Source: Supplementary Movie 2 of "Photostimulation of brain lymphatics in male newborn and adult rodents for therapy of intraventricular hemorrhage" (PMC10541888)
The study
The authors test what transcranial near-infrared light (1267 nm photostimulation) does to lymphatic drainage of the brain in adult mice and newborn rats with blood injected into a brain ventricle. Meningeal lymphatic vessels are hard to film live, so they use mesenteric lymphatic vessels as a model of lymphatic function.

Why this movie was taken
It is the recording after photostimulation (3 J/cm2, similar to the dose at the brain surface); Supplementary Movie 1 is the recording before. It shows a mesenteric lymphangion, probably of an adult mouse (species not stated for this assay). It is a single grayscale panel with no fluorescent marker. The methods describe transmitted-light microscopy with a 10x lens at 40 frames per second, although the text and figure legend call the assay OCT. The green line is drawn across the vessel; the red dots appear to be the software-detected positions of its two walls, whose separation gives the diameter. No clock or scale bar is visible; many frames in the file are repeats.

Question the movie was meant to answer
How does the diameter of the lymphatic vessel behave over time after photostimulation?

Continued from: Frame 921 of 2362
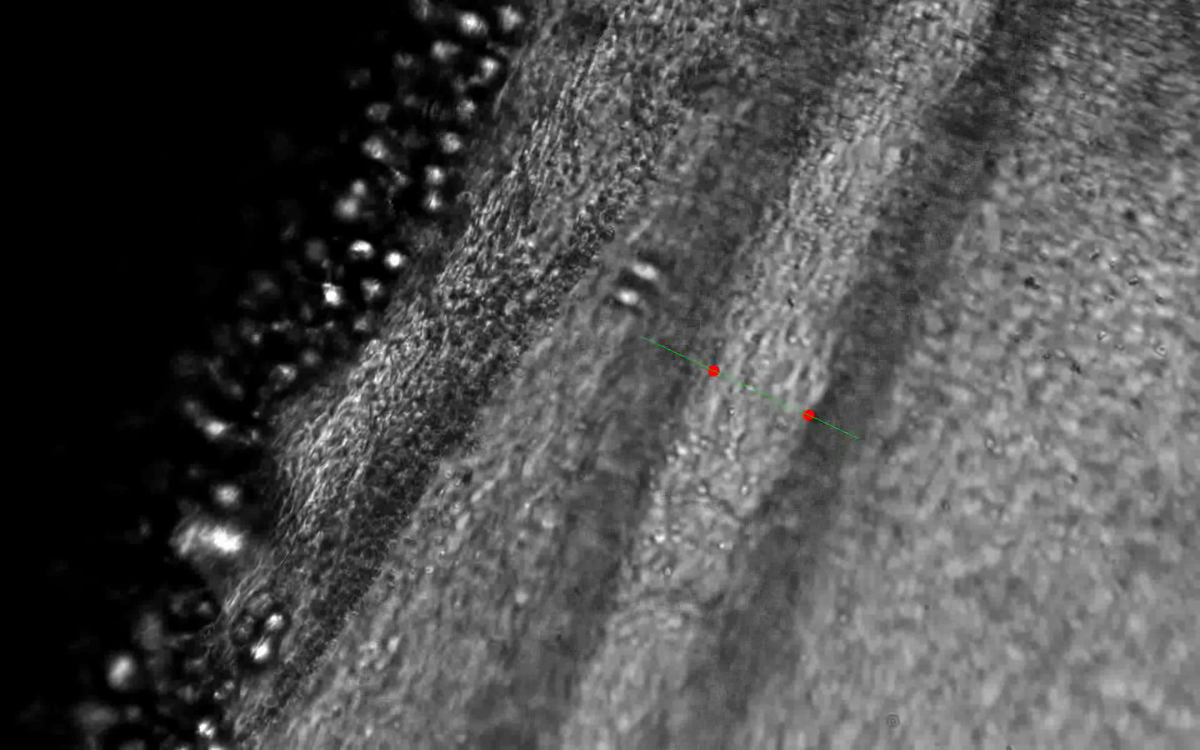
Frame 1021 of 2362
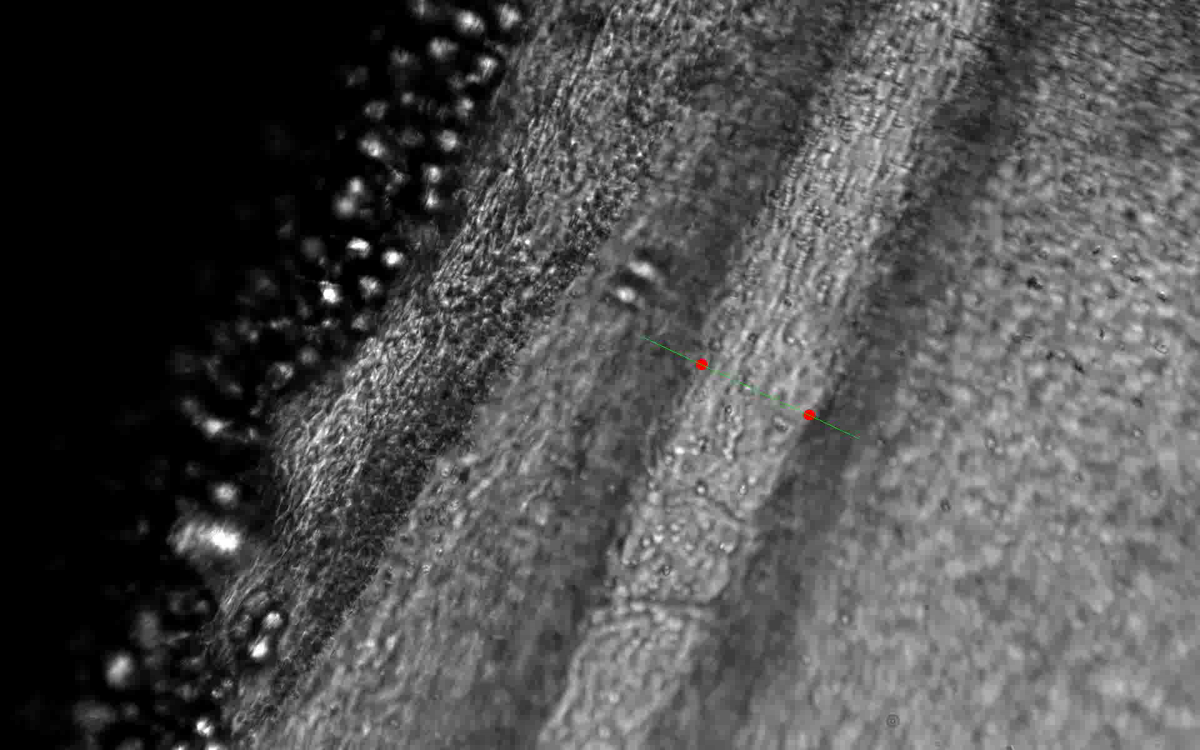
The lymphatic muscle lets go of its second contraction gradually, and the segment starts refilling. The lumen creeps open through the first half and widens faster in the second, gaining about a tenth at the measuring line and somewhat more away from the valve-like lines. It ends roughly 15% below rest, so recovery is incomplete. The wall marker nearer the granular strip jumps outward partway, but the lumen shows no matching step, so the apparent fast release belongs to the tracking. If the segment is round and keeps its length, local volume at the line rises by roughly a fifth. The same slow start occurred in the first beat, suggesting that muscle tension fades progressively while filling pressure reopens the lumen.

At the measuring line the wall nearer the granular strip makes most of the movement. The transverse line sharpens and the curved line becomes clearer as the walls part. A leaflet responding to falling pressure could do this, but so could wall movement through focus. No free cell can be followed and the attached cells keep their lengthwise order, so inflow direction is not visible in this interval.

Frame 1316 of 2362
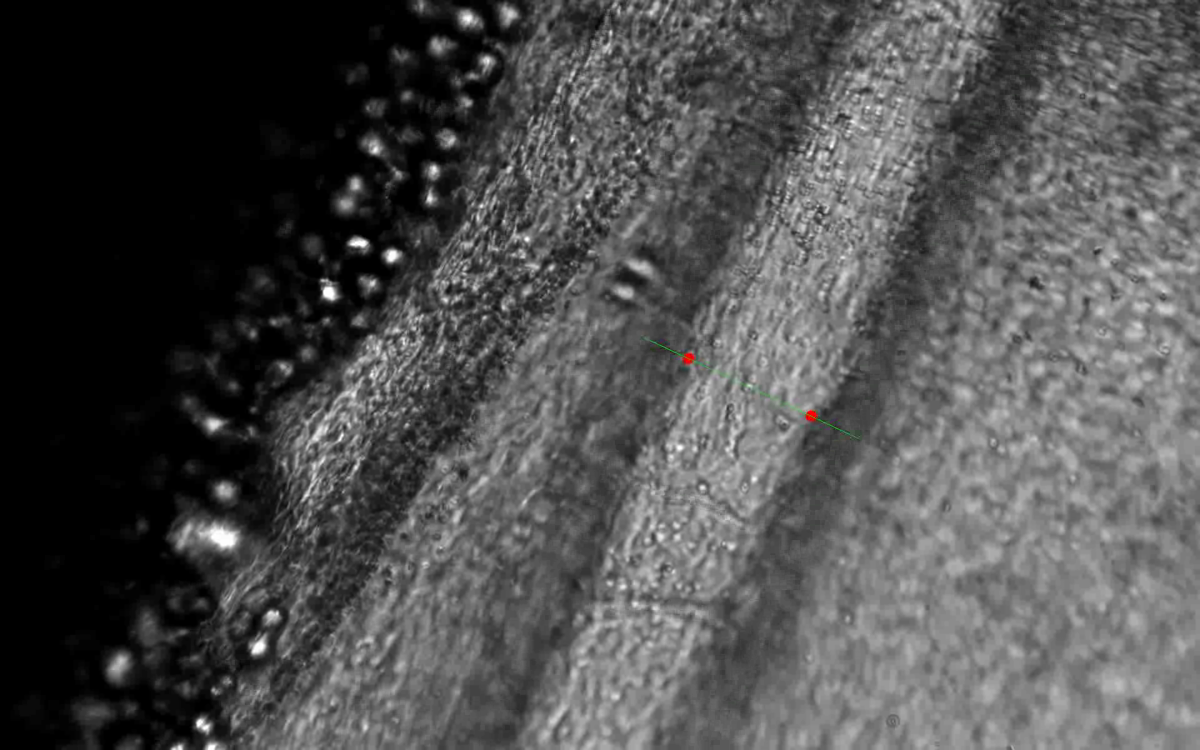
The lymphatic muscle completes its second relaxation and the lymphangion refills, then rests. The lumen widens by about 13%, quickly at first and then tapering smoothly to a plateau that lasts to the end, with no third contraction. During refilling the wall marker nearer the granular strip flips back and forth between two edges before settling on the outer one; this makes a step that the lumen itself does not show, so refilling is one continuous process. If the segment is round and keeps its length, local volume rises by just over a quarter.

The new resting width is slightly smaller than before, by about 2–8% depending on the level. A little retained tone or lower filling pressure could cause this, but the tissue has also drifted, so the change is tentative. The long plateau is probably diastole, with pacemaking muscle drifting back toward threshold.

The transverse line is sharp again and both lines go on flickering while the walls are still. Unlike the rest after the first beat, no free cell can be followed here, so lymph may be moving less, or simply carrying no visible cells. Two similar cycles suggest stable pumping, but not whether light altered it.

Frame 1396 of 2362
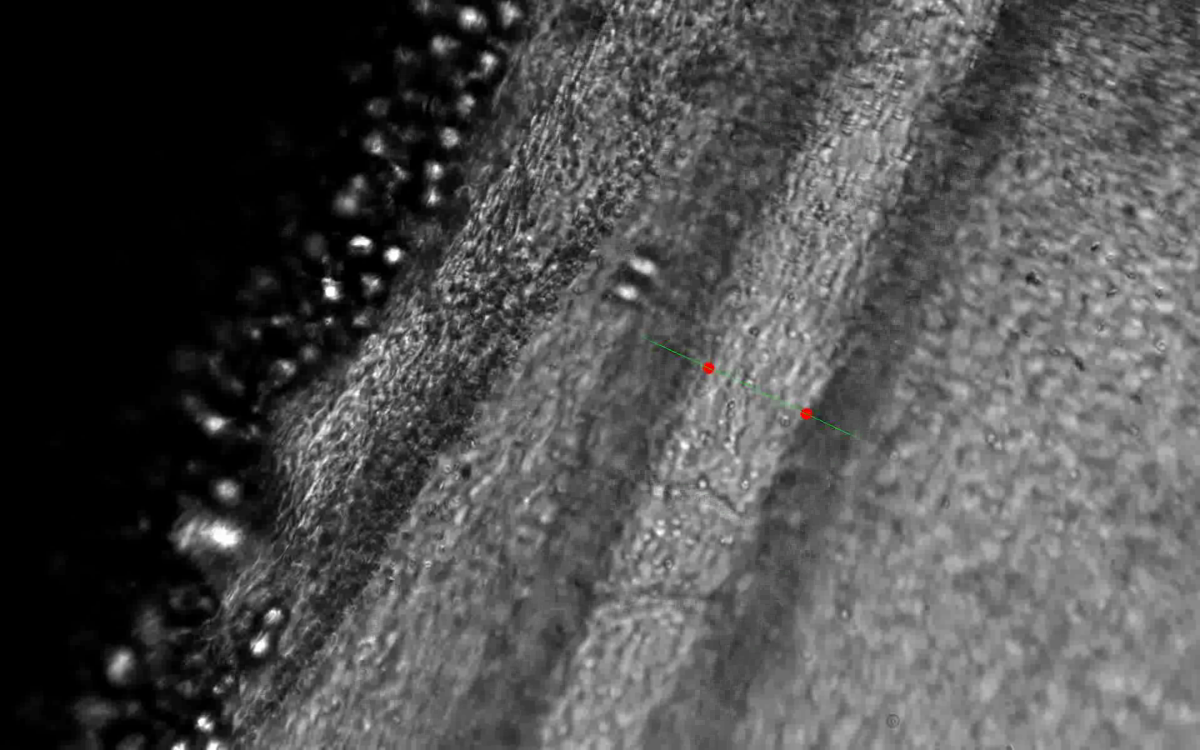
The lymphatic muscle fires a third contraction, so the lymphangion is beating repeatedly from a stable rest. The walls hold their spacing for over half the interval, then pull together rapidly. Width falls by about 20%; if the segment is round and keeps its length, over a third of its local volume leaves. This is close to the earlier depth, perhaps slightly shallower or still deepening.

The onset follows the second by roughly 590 file frames, against about 540 before. That suggests fairly regular pacemaking, perhaps with a slightly longer pause, although two intervals are too few to call it slowing.

Both walls take part. The marker nearer the granular strip travels several times farther than the other, but part of that is the software moving to an inner edge; elsewhere along the vessel the opposite wall moves at least as far. The curved line darkens and arches as the transverse line fades, so both change with the beat, through leaflet movement, folding or focus. Attached cells keep their order and no free cell can be followed during the stroke, so ejection direction stays hidden.

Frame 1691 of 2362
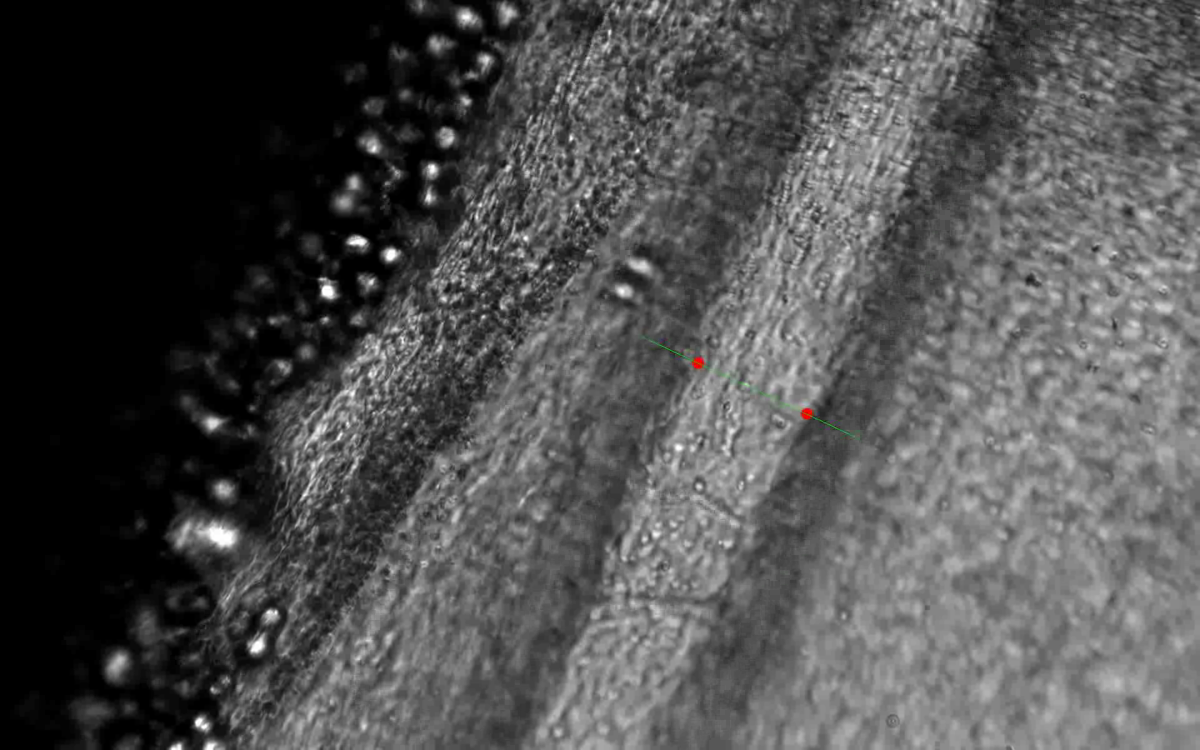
The lymphatic muscle finishes its third contraction, holds it, then relaxes into refilling. The lumen first loses another 6–7% of its width and stays narrow at roughly a quarter below rest. The last note's doubt is settled: this beat was still deepening and matches the other two. The walls then part smoothly, slowly at first and faster later, ending about a tenth below rest. A late jump of the marker nearer the granular strip is again not matched by the lumen. If the segment is round and keeps its length, local volume rises by nearly 40% from its minimum.

Three strokes of similar depth suggest that muscle recruitment and load are broadly stable across this record.

During the hold one free cell drifts away from the valve-like lines, slows, and then turns back toward them as the walls begin to part. Lymph therefore reverses briefly near the end of the stroke, as it could if an open or leaking valve lets pressure push it back before relaxation draws in new fluid. The transverse line bows and fades during the hold, then returns as the walls part, as in the second beat. A leaflet could do this, but the surrounding wall texture blurs and sharpens with it, so movement through focus contributes.

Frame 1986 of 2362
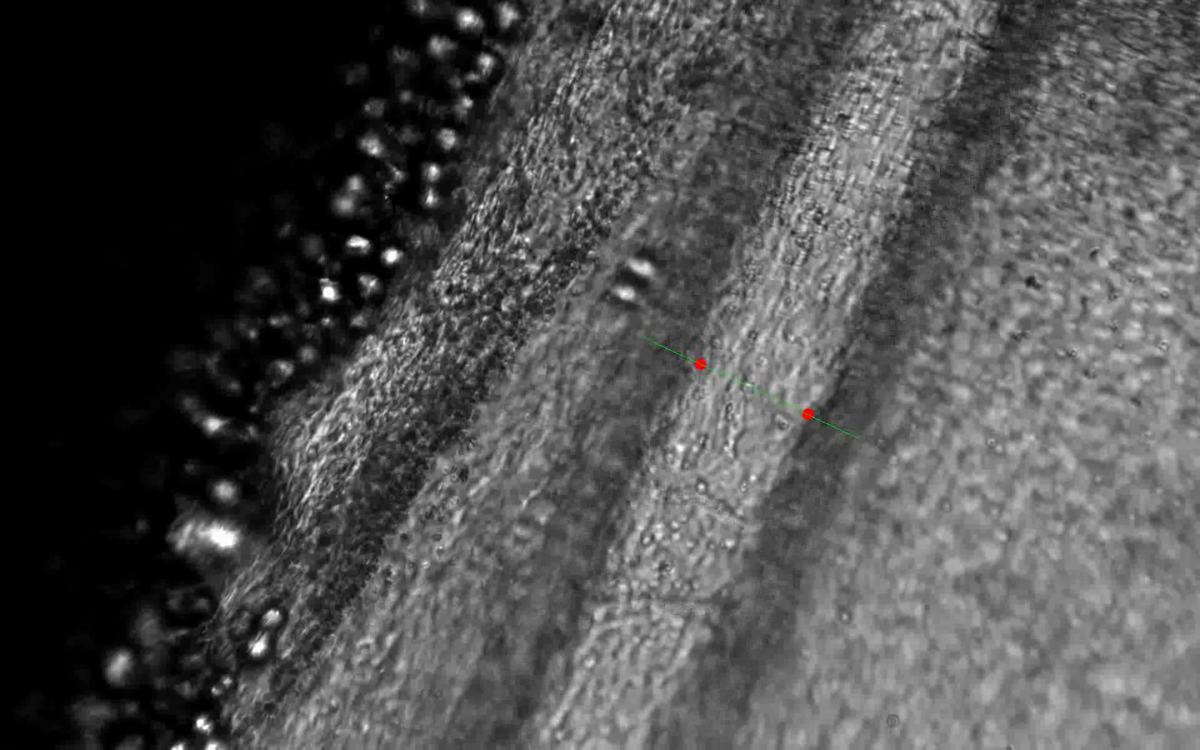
The lymphatic muscle finishes its third relaxation, rests while lymph streams through, then begins a fourth contraction. The lumen is almost equally wide at both ends of this interval, but it was refilling at the first and is emptying at the second. It widens smoothly by about 8% and slowly approaches a resting width a few percent below the first. The wall marker nearer the granular strip stays on an inner edge for long and flips outward late, which looks like a pause and a step, but the lumen shows neither.

Many free cells travel toward the curved and transverse lines, several going past both, first while the segment is still filling and again, fast, shortly before the next beat. This is the same direction as after the first beat and gives the clearest sign of net lymph transport: fluid enters from the end away from the lines and leaves past them.

Near the end, width falls by about 12% from rest, less than earlier strokes, so this beat is probably still deepening. It starts roughly 610 file frames after the third, which fits continued fairly regular pacemaking with slightly lengthening intervals. The transverse line fades as contraction starts and the curved one arches, as in the third beat. Flow during the stroke itself is not visible.

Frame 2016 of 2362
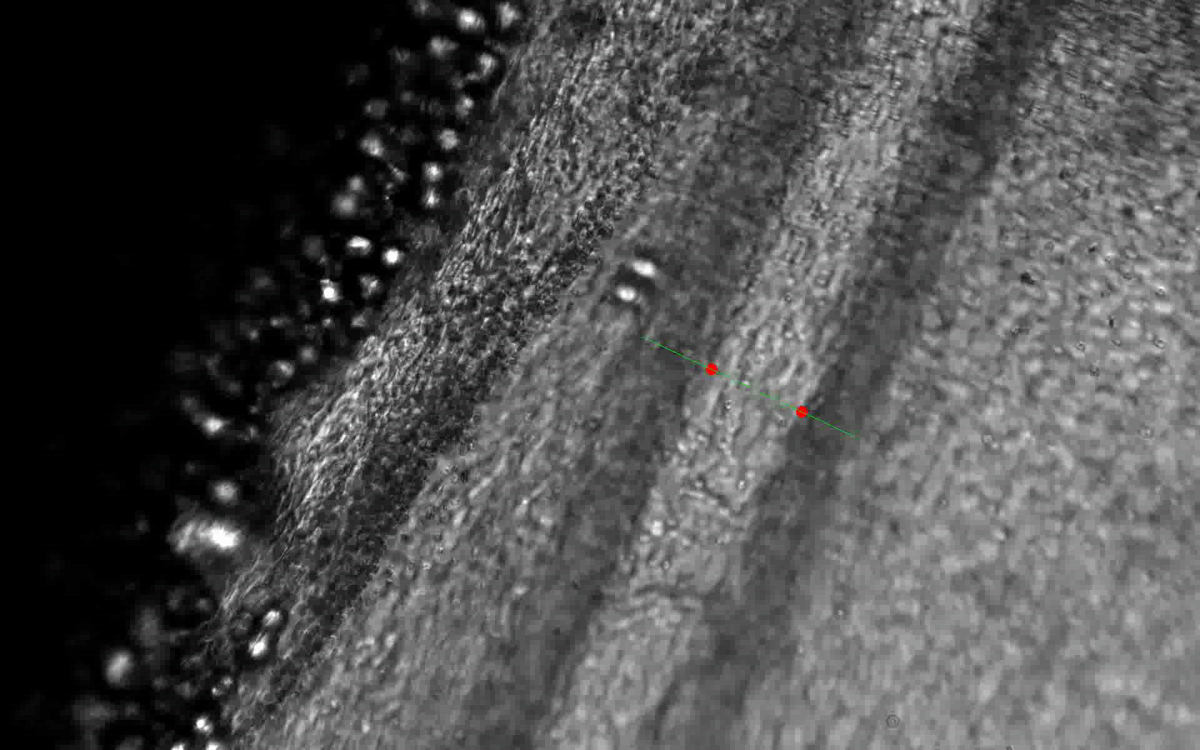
The lymphatic muscle deepens its fourth contraction. The lumen loses about another 15% of its width, more than half of it early, then goes on closing more slowly and ends roughly a quarter below its recent rest, about the depth of the first three beats. It is still narrowing at the end, so its final depth is open. If the segment is round and keeps its length, a little over a quarter of its remaining local volume leaves. A stroke at least as deep as the earlier ones argues against muscle fatigue.

The slowing probably reflects active tension approaching balance with luminal pressure and the wall's resistance to further shortening. At the measuring line the wall nearer the granular strip travels farther than the other.

The curved line darkens as the lumen narrows, then fades and changes shape late, while the transverse line bows and loses contrast. Leaflets, folds and focus still fit. Attached cells near the measuring line keep their order and no free cell can be followed, so ejection direction remains hidden.

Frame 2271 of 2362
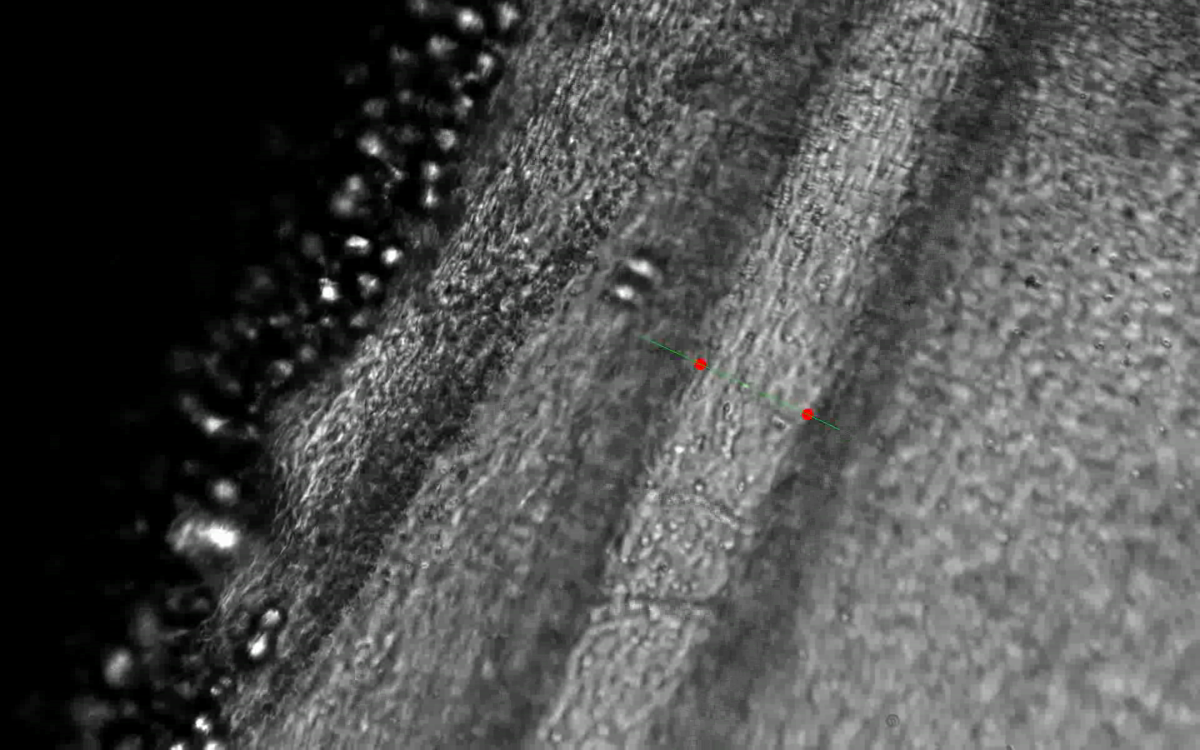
The lymphatic muscle closes the fourth contraction further, then relaxes, and the lymphangion starts to refill. The lumen first narrows by another 10–12%, to about a third below its recent rest at the measuring line and by over 40% away from the valve-like lines. The extra depth appears all along the visible vessel, so despite the blur at the minimum this is very probably the deepest beat. If the segment is round and keeps its length, about half or more of its resting volume has left. Stronger recruitment or a lower load could explain it.

Width then recovers by about a third and ends roughly 12–15% below rest. The scene shifts abruptly early in the reopening and the marker nearer the granular strip jumps later, so the apparent stages are not reliable. The opposite marker's large excursion at the minimum exceeds the wall movement seen in the image, so it does not show that the two walls swapped roles.

Free cells move toward the curved and transverse lines just before the minimum, nearly stop and slip slightly back at it, and move toward the lines again as the walls part. Outflow thus fades at peak contraction and through-flow resumes with relaxation. The transverse line nearly vanishes at the minimum and returns along with surrounding texture, so leaflet motion and focus both remain possible.

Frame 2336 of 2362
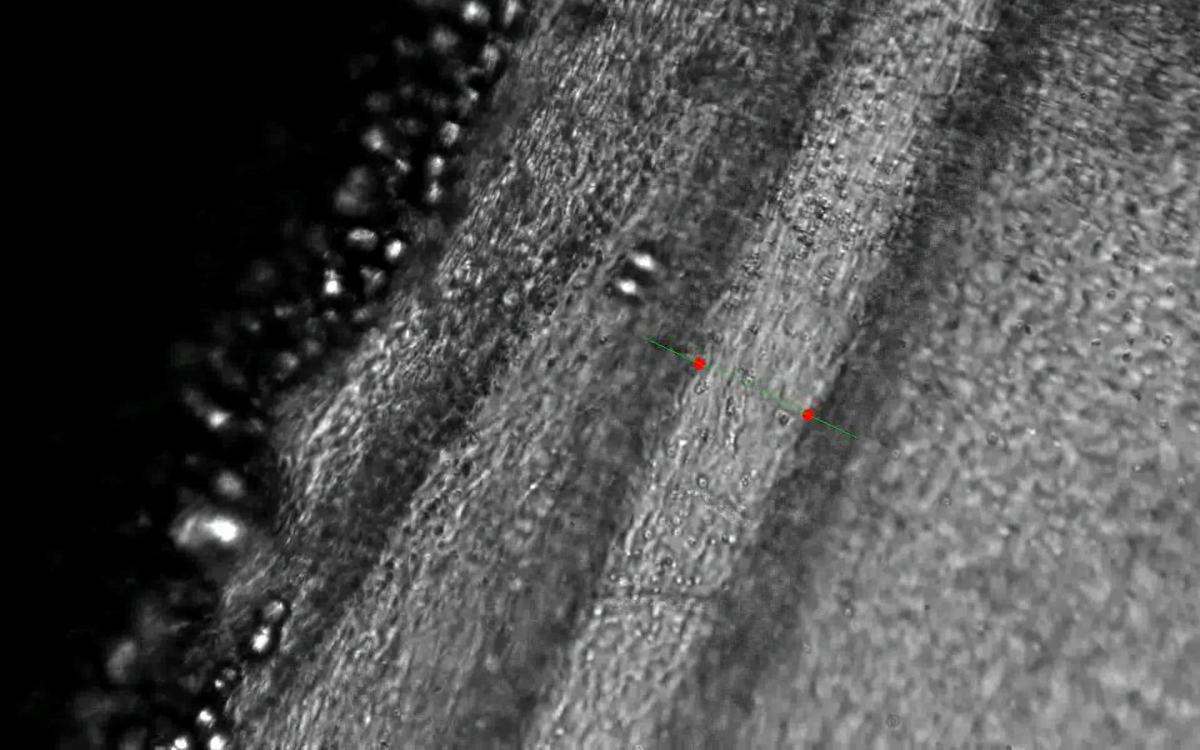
The lymphangion goes on refilling slowly after its fourth contraction, with its muscle largely relaxed. Wall separation at the markers grows by only 1–2%, but the lumen widens steadily by a few percent at several levels along the vessel, so filling continues and no fifth contraction begins. It remains about a tenth below its recent resting width at the markers, and less elsewhere. The last part of diastolic filling was slow in the third recovery too, as expected when a falling pressure difference drives the remaining inflow.

Near the end the whole tissue, fat cells included, is carried along the vessel's axis by several percent of a vessel width. Gut or breathing movement probably causes this. The granular strip keeps its texture apart from that shift, so still no red-cell flow can be read from it.

With that shift, lumen cells sharpen, the curved line fades and the transverse line strengthens; focus and position change together, so none of this need be leaflet movement. No free cell can be followed, so inflow direction is not visible here. The record so far shows four strong, recurring contractions after photostimulation; one recording cannot show whether light changed their depth or rate.

